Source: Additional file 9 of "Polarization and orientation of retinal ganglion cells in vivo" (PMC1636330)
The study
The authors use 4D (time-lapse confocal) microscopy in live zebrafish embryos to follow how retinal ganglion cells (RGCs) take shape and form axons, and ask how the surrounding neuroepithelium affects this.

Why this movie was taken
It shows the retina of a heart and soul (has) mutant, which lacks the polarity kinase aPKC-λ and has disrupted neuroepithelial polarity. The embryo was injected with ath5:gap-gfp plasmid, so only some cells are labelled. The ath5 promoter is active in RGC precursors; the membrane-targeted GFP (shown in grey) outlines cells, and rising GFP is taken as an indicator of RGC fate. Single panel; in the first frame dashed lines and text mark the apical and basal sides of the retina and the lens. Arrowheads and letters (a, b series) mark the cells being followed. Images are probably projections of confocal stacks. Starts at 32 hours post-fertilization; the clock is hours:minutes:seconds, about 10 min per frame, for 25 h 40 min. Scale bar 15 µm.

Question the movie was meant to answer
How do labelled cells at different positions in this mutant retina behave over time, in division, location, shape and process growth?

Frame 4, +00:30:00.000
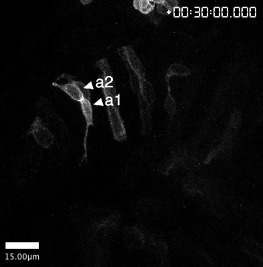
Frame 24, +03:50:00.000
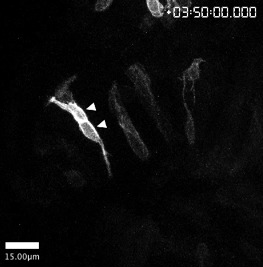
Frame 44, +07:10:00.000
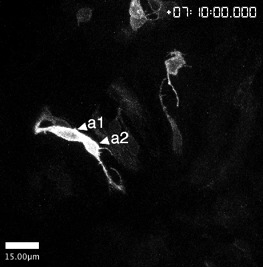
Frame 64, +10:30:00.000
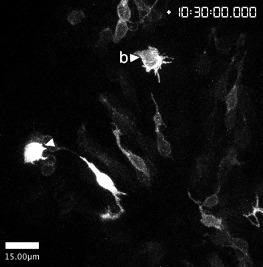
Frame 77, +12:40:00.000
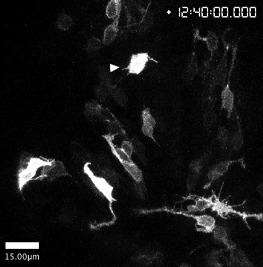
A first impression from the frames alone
The apically born sister becomes the basal RGC, while the basally born sister goes apical and divides again. Seen: at birth a2 is continuous with the apical process and a1 with the basal one. The somata overlap around 5 h 30 min to 6 h 40 min, then a2 is basal and a1 apical. a2 gains a basal trunk; a1 divides by 10 h 40 min. Inference: birth position and initially inherited process did not predict final position, because the order was inverted. This argues against a simple rule that the basal-process heir becomes the RGC. An intrinsic difference between sisters may persist without aPKC-λ. The identities through the overlap depend on the authors' labels.

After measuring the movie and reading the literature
Sister retinal cells trade places before diverging
In one mutant fish retina, one pair of newborn sister cells appears to swap order, the upper one then making an axon at the inner surface while the lower one moves outward and divides again; the authors labelled and described both fates.

The decisive test, 3D tracking or photoconversion, is impossible on this projection, and my 2D substitute failed: tracking the dim cell core gave the expected link in 6 of 6 runs, but control seeds in the wrong soma followed the same path. The case rests on brightness order and the authors' labels, in one pair.

In this aPKC-lambda mutant retina, a labelled progenitor divides into two stacked daughters. The upper, a2, is continuous with the apical process; the lower, a1, sits on the long basal process. By seven hours the labels are reversed. The cell now apical divides again, while the cell now basal extends a process along the inner retinal surface.

The letters change order between frames 39 and 40. Independently of them, the apical half of the pair is the brighter in 16 of 16 frames before the overlap and the dimmer in 11 of 11 after it, and a kymograph shows the dim region shift from basal to apical. This is what passing cells would give. Against it, the difference shrinks from frame 33, before the swap, and about 60% of core pixels are saturated at frames 39-41. I put a real exchange at about 80%.

Two parts of the reading need correction. Doubled apical strands and basal filaments are visible hours earlier, so a2 may have had its own basal process before the exchange. And no accepted rule is overturned. In zebrafish neural tube the reviewed pattern is that the apical heir becomes the neuron. In wild-type zebrafish retina the basal-process heir became ath5-positive in only 10 of 16 pairs, and commitment was independent of position. An RGC with a sister that divides again occurs in 80% of cases.

The source caption already reports that a1 moves apically and divides while a2 forms a basal axon. Figure 8 shows a different cell, and the passages read do not discuss sister order. None of three other movies opened had a pair followable from birth, so neither repetition nor a wild-type comparison was possible.

Seen: reversed brightness order and the later behaviours. Untested: passing itself, process ownership, intrinsic cause and any role of aPKC-lambda. What is left as new is one apparent soma exchange in one mutant pair, most simply ordinary sliding within a known asymmetric lineage.

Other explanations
1. No passing; labels exchanged during the overlap (about 15%). For: letters flip within one frame, frames 39-41 are saturated, the apical/basal ratio drops towards 1 from frame 33, and tracking cannot tell the two readings apart. Against: it needs the two cells to reverse in relative brightness; the authors had the stacks.
2. Column tilt or projection of two side-by-side cells (about 5%). For: somata overlap in width at frames 36-42. Against: the later separation is large and lasting.
3. Loss of aPKC-lambda, or the ectopic division, caused the inversion. For: the caption says the mother divided ectopically. Against: published wild-type data already show mismatch between basal process and fate. No wild-type pair here: untested.
4. Final position instructs fate. For: the authors favour environmental control of axon formation. Against: a2's half is brighter for the ath5 reporter about 2.5 h before the swap, weak evidence because the reporter is an injected plasmid and the dividing sister also brightens. Undecided.
5. The dividing apical cell is the faint neighbour. Against: it is much dimmer and the rounding cell is continuous with the bright apical cell.

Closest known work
Nearest: PMC7679139 (Nerli 2020, opened). Same: zebrafish retina, ath5 reporter, sister pairs, and basal-process inheritance does not settle fate (heir became Ath5+ in 10 of 16; heir moved more basally in 15 of 16; in 22% of divisions the Ath5- sister lay more basally; commitment independent of soma position). Differs: wild type, one division earlier, no order swap reported in the passages read. Left as new: one pair in a has mutant, with an apparent exchange of soma order.
PMC3485567 (He 2012, opened): in 80% of divisions giving an RGC the sister divides again. Same fates; no position data in the passages read.
PMC7345741 (Moore and Alexandre review, opened): in zebrafish and chick neural tube the apical heir becomes the neuron and the basal heir the progenitor, as a2/a1 here; the original Alexandre 2010 was not opened. Reduced aPKC/Pard3 is said to lower neurogenic divisions.
PMC5356445 (opened): non-apical progenitors in zebrafish spinal cord give two neurons; differs.
PMC2791877 (abstract only): stochastic nuclear migration in zebrafish retina, which could allow passing.

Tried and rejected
Dim-core tracking: 6 of 6 runs looked supportive, but control seeds in the other soma converged on the same path and backward seeds from the basal cell ended basal, so it is withdrawn as evidence. Automatic two-peak detection failed in most early or overlapping frames; its selected ratios were replaced by the every-frame split. That split fails in frames 20-21 and 52, where the mask covers little or only one soma. Before frame 23 brightness order is inconsistent, so no early reporter asymmetry is claimed. A second pair was too dim and crowded. Splice or duplicate frames: none.

